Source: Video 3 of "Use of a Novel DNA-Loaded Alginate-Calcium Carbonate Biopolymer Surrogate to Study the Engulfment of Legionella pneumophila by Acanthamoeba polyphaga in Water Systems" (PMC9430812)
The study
The authors made alginate-calcium carbonate microparticles resembling stationary-phase Legionella pneumophila in size, shape, surface charge and hydrophobicity, and test whether they can stand in for the bacterium in work on its interaction with free-living amoebae.

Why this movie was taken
It is part of the live confocal imaging of A. polyphaga trophozoites incubated with the particles (200 per amoeba) in dechlorinated, filter-sterilised tap water at 30°C. No bacteria were added. Single panel: bright field (grey) merged with fluorescence (red) from alizarin red-S, which binds calcium in the particles; the amoebae were not separately labelled. Recordings were made at 0, 3.5, 12, 24 and 48 h; this one is probably from 12 h, but no time is printed. Methods give one image every 15 s; 117 frames, playback interval not confirmed. Scale bar 25 µm.

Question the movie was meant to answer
Where are the particles relative to the amoebae, does this or their signal change, and what shapes and movements do the amoebae show?

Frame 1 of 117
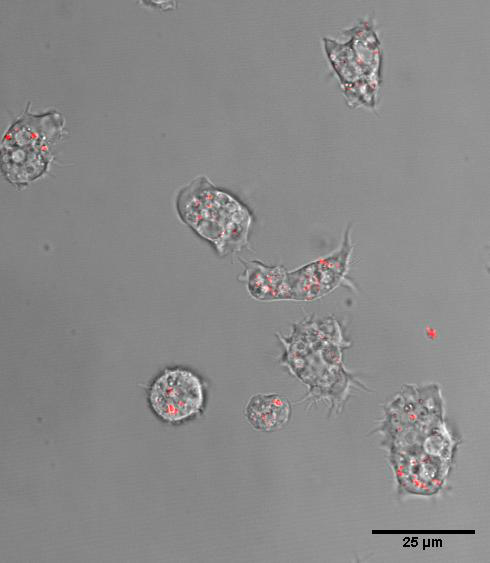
Acanthamoeba polyphaga trophozoites are crawling predators that graze on bacteria. Actin drives their lobes and the tapering spines called acanthopodia. Prey is taken up by phagocytosis into vacuoles, which in Acanthamoeba normally acidify and fuse with lysosomes, while a contractile vacuole expels the water that enters by osmosis in a dilute medium like tap water. The experiment asks whether alginate-calcium carbonate particles the size of Legionella are handled as prey. They cannot act on the host as the live pathogen does, so any uptake reflects the amoeba's own feeding machinery. Alizarin red-S reports particle calcium, and acid could in principle dissolve the carbonate and weaken the signal.

Uptake appears well advanced already: nearly all the alizarin signal lies within amoeba outlines, as scattered spots and small clusters among the vacuoles, with one obvious clump still free. A single merged view cannot fully exclude particles stuck above or below a cell. Load varies, and the very spiny central amoeba carries only faint signal. Most amoebae are spread or elongated with acanthopodia, as active trophozoites are, and several hold large clear vacuoles, some possibly contractile. Two are rounded yet contain particles; with no distinct double wall, they may be loosely attached, preparing to divide or starting to encyst.

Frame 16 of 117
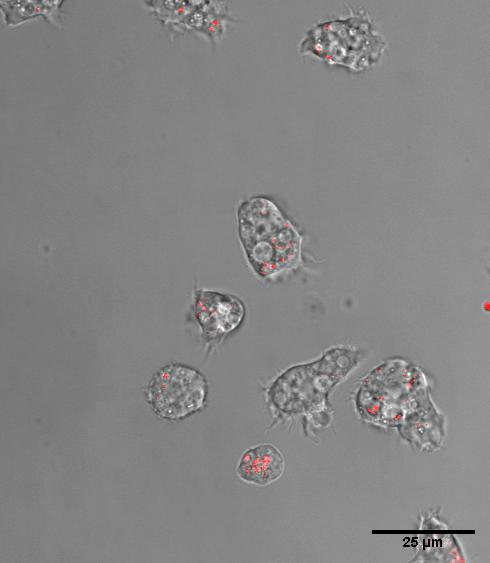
The amoebae keep crawling, and their particle loads travel and reshuffle with them. This strengthens the case for uptake: cargo in vacuoles would be carried by cytoplasmic flow, although surface-bound particles could also ride along. The strongly loaded elongated trophozoite pulls in to a compact form after touching its upper neighbour, while the sparsely loaded spiny amoeba meets the large one beside it, then separates as a long, lobed cell. Probably actin-driven protrusion and myosin-driven contraction underlie these reversals. Neither encounter shows a clear particle transfer or fusion, and the spiny cell stays poorly loaded, so feeding history or state may differ between cells.

The small rounded amoeba shifts about 13 µm, slightly more than its own diameter, without obvious lobes, which suits weak attachment, while the larger one stays put. Signal area roughly triples in the former and falls in the latter with no visible capture. Particles moving through the focal plane would explain both, so neither is good evidence of new uptake or of carbonate dissolution. The free clump drifts out of view uneaten, its fluorescence vanishing and returning between frames while its dark body stays visible, as expected when a particle bobs through a thin confocal section.

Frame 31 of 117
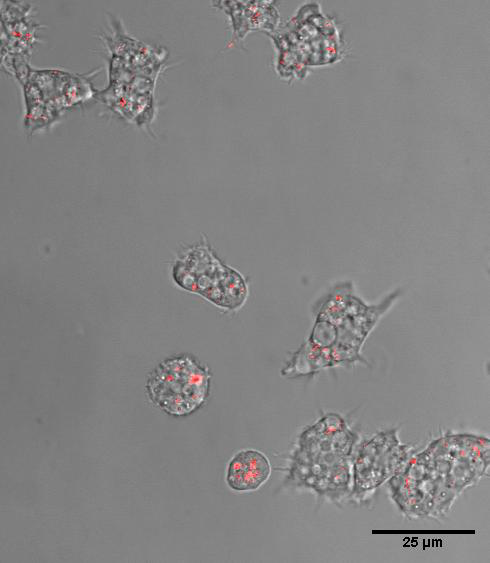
The trophozoites keep crawling and now gather into contact groups. The recently compacted amoeba first pulls in its acanthopodia, becomes a smooth, refractile ball for about two frames (roughly 30 s at 15 s per frame), then spreads and crawls on, spiny again. Brief rounding is therefore part of its motile cycle, probably cortical contraction with loosened adhesion, and need not mean encystment. The sparsely loaded spiny amoeba stretches toward a newcomer, then pulls into a broad, spiny form, and ends in a row of three with that newcomer and the large loaded cell. The outlines stay distinct, so this looks like contact or adhesion, not fusion. Two more amoebae that crawled in meet through a narrow extension, probably a chance contact.

The central amoeba's alizarin-labelled particles shift between its ends around a clear ring about 5 µm across as it reshapes, as expected for vacuole-borne cargo in streaming cytoplasm. The ring is of similar size whenever it is in focus and sometimes holds a grain, so a storage or food vacuole, or the nucleus, fits better than a contractile vacuole, which should fill and empty.

The larger rounded amoeba stays put but gains a bright patch. With no capture seen, cargo entering focus or aggregating is likelier than new uptake. The small rounded cell keeps its heavy load, so rounding has not emptied it.

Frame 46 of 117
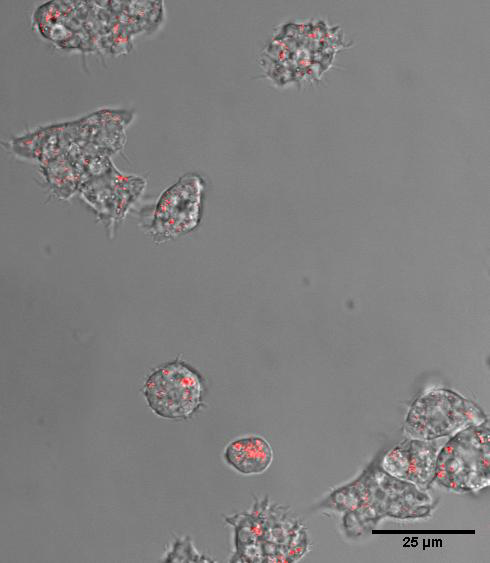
The central amoeba crawls into the lower contact group. It flattens, throws out several lobes and advances behind a broad ruffled front with its clear round body toward the trailing end. That body stays close to 5 µm across for several minutes and no sampled frame shows it emptied, so its rear position alone does not make it a contractile vacuole. The cell then rounds against the newcomer, covering roughly 30 µm, or about 8 µm/min if frames are 15 s apart. The spiny amoeba and newcomer partly separate while joined by a narrow process, then press together again, so adhesion is reversible. Boundaries remain visible in the resulting foursome, arguing against fusion. The upper pair overlaps more closely as the compact amoeba crawls toward it.

The central amoeba's alizarin signal weakens as it flattens, then partly returns, and the larger rounded cell's bright patch fades, is drawn into a streak in one frame and reappears. Cargo leaving and re-entering focus fits better than dissolution. That rounded cell bears short acanthopodia, so mature encystment is unlikely. The small one keeps its dense load. A free particle passes beside the spiny amoeba, but no engulfment is resolved.

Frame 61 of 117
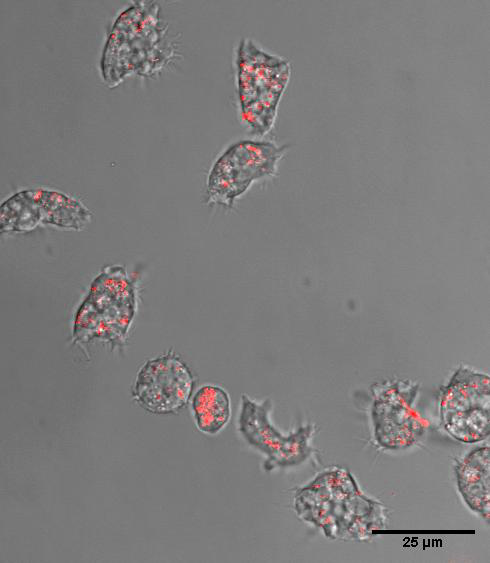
The trophozoites break up their contact groups and crawl apart, confirming reversible adhesion without fusion. The upper cluster separates into individuals, and the lower foursome loosens, although crowding and exits from view obscure identities. The amoeba beside the upper cluster again draws in, becomes nearly smooth and round, then re-extends acanthopodia within roughly a minute or two at 15 s per frame, repeating its earlier brief rounding.

Two spiny amoebae crawl up from below. One reaches the small rounded cell, which then turns and shifts about 10 µm until it touches the larger rounded cell. A push by the neighbour would explain this, as would local flow, and either fits weak attachment.

One amoeba stretching out of the former foursome gives the clearest candidate for a capture so far. A bright clump sits against the outside of its narrow neck for several frames; the cell shortens and its outline closes around that side, and an intense alizarin strand about 9 µm long then runs from inside the cell across its margin. Drawing-in of an adhering clump fits this order, but expulsion or a moving surface-bound clump is not excluded.

Alizarin signal roughly doubles across the amoebae, from about 4 to 7% of their area, and covers nearly half of the small rounded cell. Too few free particles are in view for seen captures to explain this; focus change or dye spreading inside the cells is possible.

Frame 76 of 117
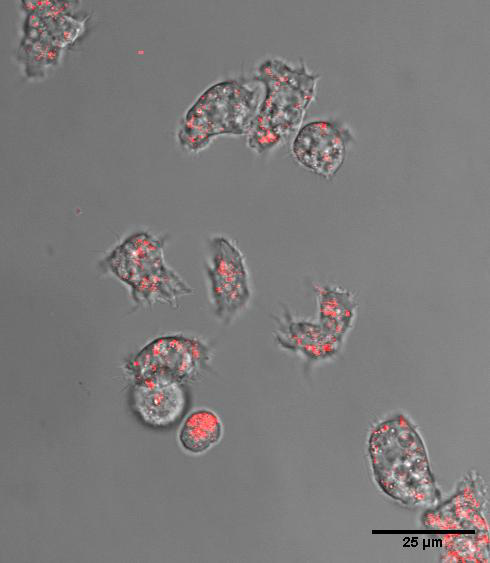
A trophozoite's crawling force now shifts its weakly attached neighbour. The amoeba above the larger rounded cell stretches, crowds its alizarin-labelled cargo into one end, then presses against that cell and partly overlaps it. The rounded cell blurs and its signal almost vanishes, then both partly recover, probably because the crawler levered it out of the focal plane. This supports focus, not carbonate dissolution, as the cause of its earlier signal changes. Its outline persists, so neither fusion nor cannibalism is evident. The small rounded cell separates from it, still densely loaded.

The arc-shaped amoeba compacts, changes shape and crawls roughly 40 µm past them, about 10 µm/min at 15 s per frame, its particles shifting throughout. Above, three amoebae regroup, and one becomes compact with shorter spines.

The strand's projection is gone one frame later, leaving bright signal just inside that amoeba's margin and no obvious free clump. After the clump's long stay on its surface, drawing-in is the likeliest reading, though a focus shift or movement during scanning would look similar and no closed vacuole is resolved. That amoeba then touches and leaves its large neighbour without visible transfer, and ends the interval bent. Signal across the amoebae edges up further, to about 9% of their area.

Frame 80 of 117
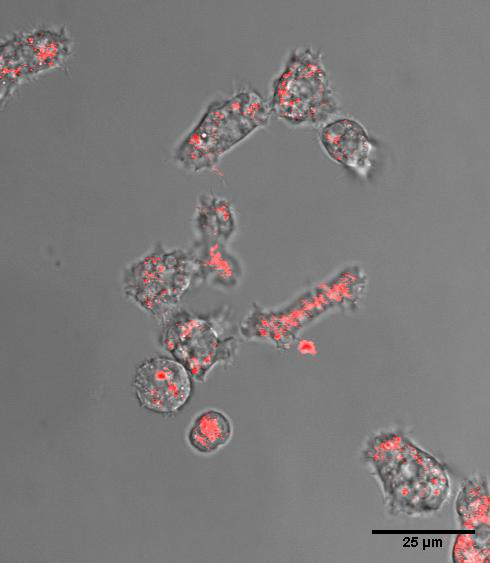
The amoeba that carried the strand, bent a moment ago, straightens into a rod a little over 30 µm long, and may be egesting particles. As it narrows, its alizarin-labelled cargo brightens into an axial band; a streak then appears along its flank, and one frame later a compact clump lies free a few micrometres away. Egestion of vacuole contents fits this order, and could include what it seemed to draw in under five minutes earlier, but no vacuole is seen opening. A clump carried on the cell surface, or a free one drifting into focus, could look the same. Much cargo stays inside, so any release is partial, and squeezing cytoplasm into a narrower, thicker body could explain the brightening.

The spindle-shaped amoeba pinches into a waist and lobe where particles crowd, while touching its spiny neighbour; no transfer is visible.

The larger rounded cell regains a sharp outline and its bright clusters as the crawler slides off to its side, strengthening the focus explanation. The small rounded cell's cargo looks more central and its outline slightly indented, perhaps through turning; this is not evidence of division.

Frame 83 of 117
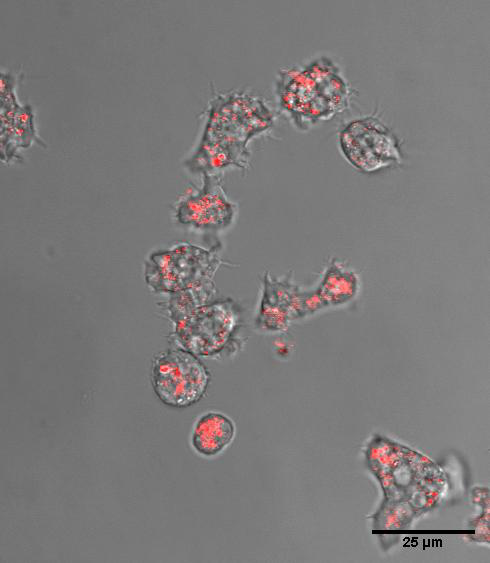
The spindle-shaped amoeba draws its particle-filled lobe back, and the cargo appears to return with it. The lobe narrows to a bulb on a thin neck, then loses signal as alizarin-labelled particles increase in the main body, leaving only a faint remnant. This fits cytoplasmic backflow carrying vacuoles, though refocusing may contribute, and it shows that the waist was reversible, not division.

The rod-shaped amoeba becomes a dumbbell: its middle thins, cargo gathers at the smoother end, and the other end spreads with acanthopodia after briefly touching the crawler. Probably opposing adhesions stretch it while cortical contraction squeezes cytoplasm aside. The nearby free clump keeps a dark body while its fluorescence fades, so leaving the thin confocal section is likelier than dissolution. It shifts about 6 µm but is not re-engulfed; egestion remains unproven.

The crawler and spiny amoeba now touch, and the large lower amoeba extends a particle-bearing lobe. The small rounded cell loses its indentation, further weakening any suggestion of division.

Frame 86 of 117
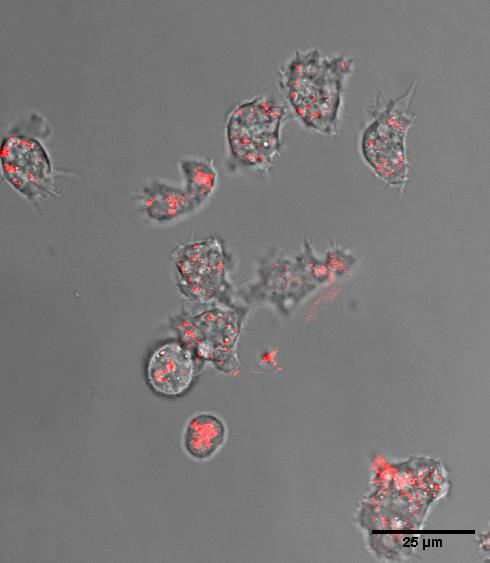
The dumbbell amoeba reverses its constriction: its thinned middle fills out within about two frames and it spreads into a flat, spiny sheet, so the waist was again part of crawling, not division. Its alizarin-labelled cargo disperses and dims as the body thins and blurs. A narrow process now links it to the crawler, while the spindle-shaped amoeba, now bent, briefly trails a fine thread to the spiny cell that is gone a frame later. These are probably adhesive contacts stretched as cells pull apart.

The free clump's fluorescence returns strongly, confirming that its fading was loss of focus, not dissolution. It then turns ragged, with specks scattered toward a lobe the crawler has extended nearby. The clump may be a loose aggregate disturbed by fine acanthopodia or flow, but no capture is seen. A striped streak beside the spread amoeba suggests particles moving during scanning; whether they are expelled, surface-borne or drifting is unresolved. Particles also protrude at the large lower amoeba's margin, with the same ambiguity.

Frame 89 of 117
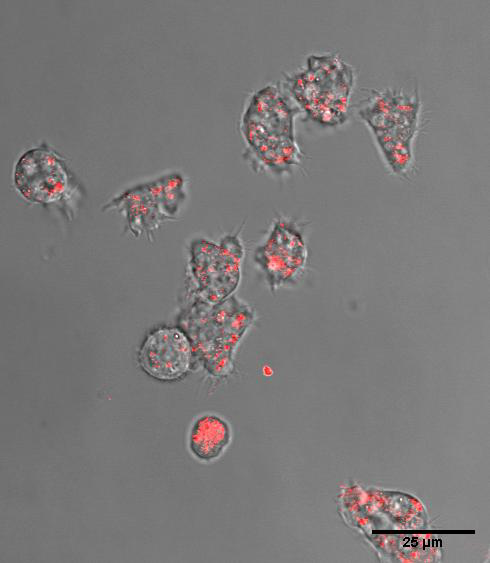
The flat, spread amoeba breaks its narrow link to the crawler and draws into a compact, spiny body within about two frames, probably as cortical contraction outpulls a weak adhesion. Its alizarin-labelled cargo sharpens as it thickens, so the earlier dimming was thinning or defocus, not loss of particles. The bent amoeba first narrows to a neck with particles strung through it, then shortens, fills out and sprouts acanthopodia, which suits vacuoles carried along by streaming cytoplasm. The crawler and spiny cell press together along a broad front, still with distinct outlines.

The free clump darkens for a frame, then shines again with a compact outline, but its bright area is less than half of what it was before it turned ragged, roughly 4-5 µm² against 11-14 µm². It may have shed loose material, as a disturbed aggregate would, or it may simply lie differently in the confocal section. It remains uneaten near the crawler, and the striped streak has gone.

The larger rounded cell loses most bright clusters despite a sharp outline. No release is seen, so particles moving within the cell, out of the confocal section, are likelier than dissolution. The small rounded cell stays densely loaded.

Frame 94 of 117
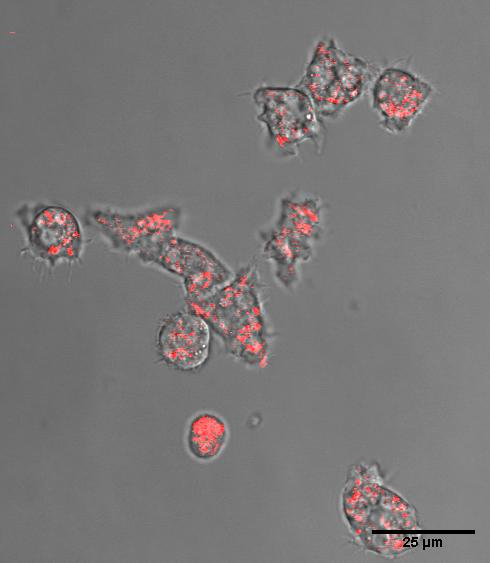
The spiny amoeba is elongating between two neighbours, so it and the crawler now form a chain with the bent amoeba, which crawls in and touches its free end. Its narrow, particle-filled neck briefly blurs the boundary with the crawler, but a seam reappears, so overlap is likelier than fusion and no particle transfer is shown.

The larger rounded cell shifts about 5 µm alongside the reshaping crawler, as expected if adhesion drags a weakly attached cell. Its alizarin-labelled clusters return without visible capture, supporting cargo moving through the focal section rather than dissolution.

The veil-trailing amoeba on the far side elongates, crawls roughly 15 µm, then rounds again with acanthopodia, another sign that rounding alone does not mean encystment. The recently compacted amoeba stretches out again, its cargo spreading along its length.

The free clump jumps several micrometres within a frame, then loses fluorescence while a faint body persists. Given its earlier recovery, defocus is likelier than dissolution. It remains uneaten. Signal in the small rounded cell keeps growing and now covers about two-thirds of it, again with no capture seen, so the rise is not feeding that can be watched.

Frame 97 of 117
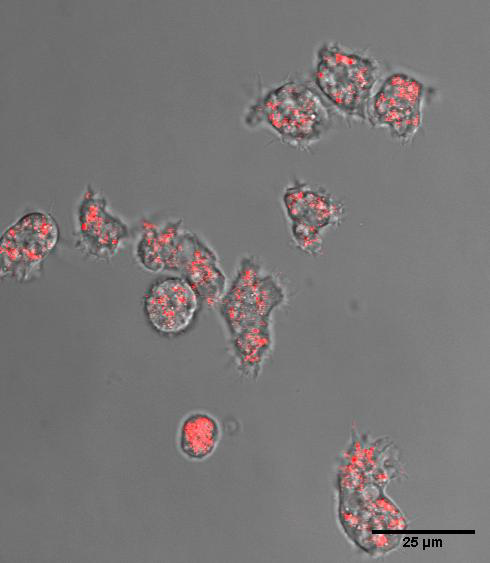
The chain of amoebae pulls apart, so its contacts were again reversible adhesion. The spiny amoeba's end of the chain stretches into two particle-filled bulbs joined by a narrow bridge, then shortens into one bilobed body, while a smaller amoeba separates at the far end and the crawler detaches. Crowding obscures who is who midway, so I cannot exclude two overlapping cells; division is not shown.

The larger rounded cell shifts about 9 µm, mostly in the last frame, staying beside the bilobed body as the crawler leaves. It was probably dragged by adhesion. Its alizarin-labelled clusters rearrange but persist.

The large lower amoeba pushes out a lobe bristling with acanthopodia. Particles fill it while a clear vacuole sits at the waist, as expected when actin protrusion draws in vacuole-laden cytoplasm. The veil-trailing amoeba likewise elongates toward its veil and partly leaves view, so the veil may have been a leading lamella rather than a trailing one.

The free body stays uneaten, blurred and without fluorescence; defocus still seems likeliest.

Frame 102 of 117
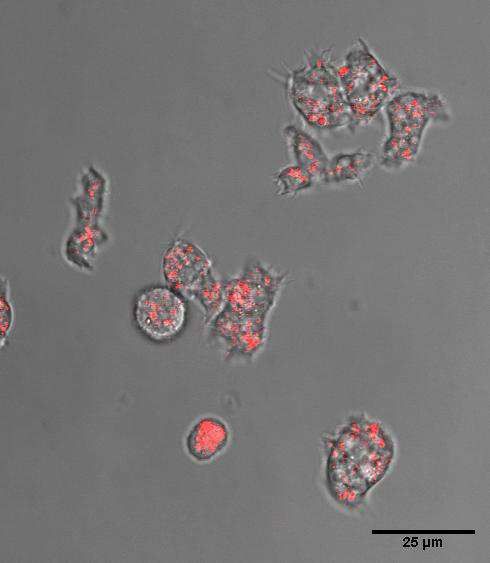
The bilobed amoeba behaves as one motile cell. Its halves merge into an arc around the larger rounded cell, then it straightens and rounds at one end, leaving a particle-filled neck toward the crawler, which touches it again. This makes two overlapping cells less likely and gives no support for division.

Below the upper trio, another amoeba goes from compact to broad, then sends out arms joined by a thin bridge, probably pulled by opposing adhesions. It resembles earlier reversible waists, but the outcome is still open. Two of the trio press together so that their boundary blurs, then a seam reappears, which argues against fusion.

The large lower amoeba retracts its lobe and becomes oval within about two frames. Its cargo redistributes, and the waist vacuole can no longer be picked out; emptying is unproven.

The larger rounded cell's alizarin clusters brighten, then dim as its margin changes focus; the small one stays densely loaded. The free body drifts several micrometres away. It sharpens briefly without regaining fluorescence, so defocus is now less certain; it may be a different body.

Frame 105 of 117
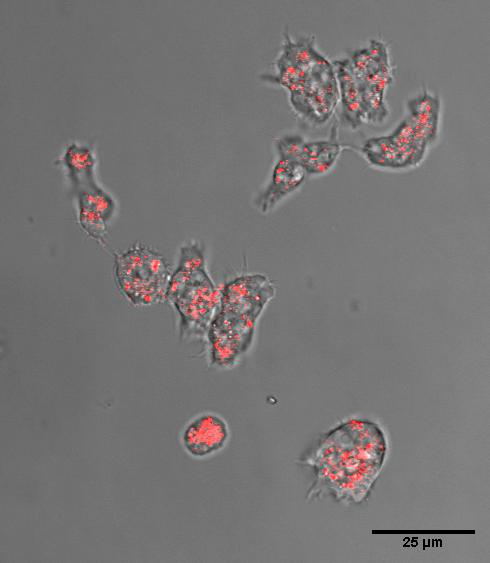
The larger rounded cell returns to a spread, motile form. Over three frames it loses its raised, sharply rimmed look, flattens, sprouts short acanthopodia and shifts roughly 10 µm, ending joined by a fine thread to the elongated amoeba beyond it. Its long rounding was therefore reversible; it was probably a weakly attached trophozoite re-adhering through actin-driven protrusions, not an encysting cell. Its alizarin-labelled cargo stays aboard.

The bilobed amoeba draws in its neck, then elongates between that cell and the crawler. The crawler's waist briefly sharpens into a seam-like line and then softens, so division is again unsupported, though overlap is possible. The upper pair separates along a clear gap, excluding fusion. The multi-armed amoeba below shortens to two joined lobes, with threads running to its neighbours, as expected of stretched adhesions.

The free body regains strong fluorescence for one frame while drifting, so it is probably the earlier clump after all. It then looks dark though sharp, perhaps just outside the thin confocal section. The small rounded cell remains densely loaded.

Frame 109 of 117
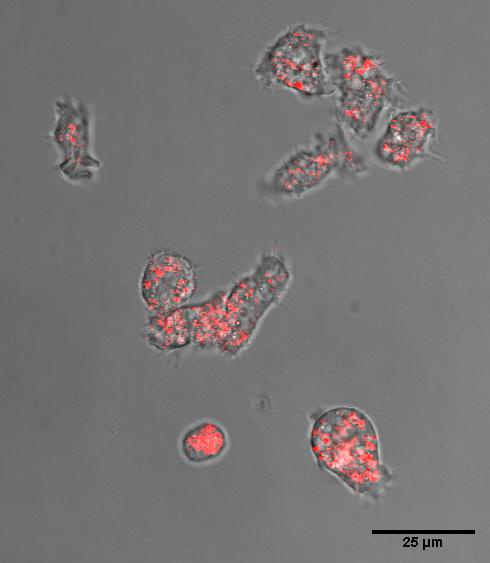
The multi-armed amoeba resolves its waist as a motile cell would. It straightens, thins to a neck between unequal particle-filled ends, then draws into one body within two frames, so its lobes were not dividing daughters. A small spiny, particle-bearing patch remains between it and the upper trio; it could be a partly defocused process or a fragment.

The bilobed amoeba swings from upright to crosswise and presses into the crawler. Their boundary blurs, and a sharp seam then appears nearer the far end. Probably one cell slid over the other, so the seam marks an overlap edge; fusion is not shown.

The thread to the once-rounded cell is gone as the elongated amoeba beyond it compacts beside a folded lamella. The large lower amoeba smooths one end and tapers to a spiny other end, as in front-rear polarisation.

The small rounded cell's cargo shifts aside, briefly exposing particle-free cytoplasm, which suits internal movement or turning. The free body blurs and drifts, uneaten.

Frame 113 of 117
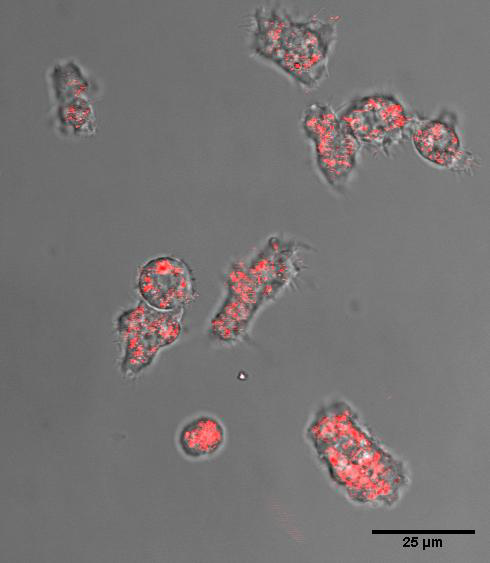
The bilobed amoeba and the crawler pull apart, confirming that they were two overlapping cells. Their seam gives way to a thin veil, then a faint link, and finally a gap several micrometres wide. One becomes a flat, pointed cell; the other stays a spiny rod and briefly extends a fine acanthopodium roughly 10 µm long, showing how fast these actin-supported probes come and go.

The once-rounded cell regains a smooth, sharply rimmed outline, so its return to a motile form was temporary. Alizarin-labelled cargo rings a clearer centre, possibly the nucleus or a vacuole. No cyst wall is evident.

Above, the multi-armed amoeba draws in the spiny patch, which was therefore probably its own process, and joins a chain with two neighbours as the topmost amoeba leaves. The large lower amoeba loses its smooth end and elongates, so that polarity was short-lived, and its signal becomes the heaviest among the crawling cells. Across the amoebae signal now covers over a fifth of their area, with hardly any free particles in view to supply it.

The free body sharpens, refractile but almost without fluorescence; defocus or low dye content could explain this. It remains uneaten. Faint streaks suggest other drifting particles, with no release seen. The small rounded cell is unchanged.

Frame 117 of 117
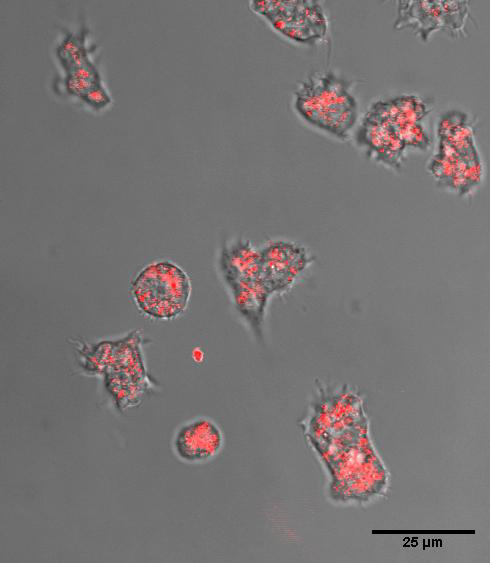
The amoebae end the recording still motile and still carrying particles. The pointed amoeba peels off the once-rounded cell, and the upper chain splits into three. One chain member draws out a particle-free tapering tail, then retracts it within about three frames, probably as cortical contraction overcomes a lingering adhesion. The spiny rod bends into a two-lobed body with a similar tail, and the large lower amoeba forms a waist, with cargo crowded into one end.

The once-rounded cell stays smooth and sharply rimmed, with short acanthopodia and no evident cyst wall. Its clearer centre persists throughout, which leans toward nucleus over contractile vacuole, though the interval is short. The small rounded cell keeps its dense load.

The free body regains strong alizarin signal and keeps it for two frames, so defocus explains its dark spells better than low dye content. It remains uneaten. Signal now covers about 22% of amoeba area, against 2-3% in the opening minutes, a rise shared by nearly every cell. Seen captures cannot account for it, and it runs opposite to the loss of signal expected if calcium simply dissolved away. Overall, cargo movement supports earlier uptake, but this interval shows no unambiguous engulfment, egestion or dissolution.

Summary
*Acanthamoeba polyphaga* feeds by phagocytosis and crawls using actin protrusions and cortical contraction. Most amoebae already held particles at frame 1, so the main uptake probably preceded the recording. Times below assume 15 s per frame, about 29 min in all.

Trophozoites crawled at up to roughly 8-10 µm/min. Cargo shifted with their lobes, as expected of vacuoles in streaming cytoplasm. They repeatedly grouped and separated (around 7-15 min and 20-29 min) without proven fusion or transfer. Waists formed and filled in again, so they were not divisions. One amoeba rounded for only about 30 s (near 4 min) and crawled on; the larger rounded cell flattened at about 26 min, then rounded again by 28 min.

Alizarin signal covered 2-3% of amoeba area for the first 8 min, about 7% at 15 min and about 22% at the end. Nearly every cell shared the rise, and cells at the edge of view rose too. Hardly any free particles were in view to supply it.

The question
The movie answers it partly. Location is fairly clear: most signal lies within amoeba outlines and travels with the cells (frames 1, 61, 102, 117), supporting internalisation, although a single merged view cannot exclude every surface-bound particle. Some particles stay free (frames 1, 86, 117).

Signal per amoeba rises about eightfold, with most of the gain after frame 61. Capture and egestion are not proven. The best candidate capture is the clump held on one amoeba's neck (frames 56-59), whose outline closes around it before a strand spans its margin (frame 61). The same amoeba has a free clump beside it at frame 80. Loss of signal by dissolution is not seen.

Shape and movement are answered clearly: spiny, elongated, bilobed and rounded forms interconvert, and most amoebae keep crawling. No cyst wall is evident. The movie cannot compare particles with *Legionella*.

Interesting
The shared rise is clear, its cause uncertain. Uptake in view is too rare to explain it. Focus drift, dye spreading from partly dissolved particles into vacuoles, light-induced fluorescence and display changes remain possible. The bright field dims by about 17% meanwhile, so imaging was not constant. In another recording from this study, a particle pile that stayed in place, outside the crawling amoebae, also roughly doubled its signal, so part of the rise may come from recording itself. Free clumps here are saturated and cannot test this. Z-stacks at fixed gain, particle-free amoebae and a calcium-independent label would.

The small rounded cell departs from the shared course: its signal rises from frame 1, while the others are still level, to about two-thirds of the cell by frame 94, then levels off. It may be concentrating cargo, turning, or binding leaked dye in its own calcium or acidic stores.

The larger rounded cell flattened and re-rounded within about 2 min, so rounding here need not mean encystment. I am fairly confident of the reversal, but not of its trigger. Adhesion imaging with an actin reporter, plus cellulose staining for cyst walls, would test weak attachment against early encystment.

A free clump remained uneaten near crawling amoebae from about 20 min onward, though its identity between frames is only probable. It may be too large or poorly adhesive, the cells may be full, or it may sit above their reach. Offering sized clumps to fed and starved amoebae, with 3D tracking, would distinguish these.

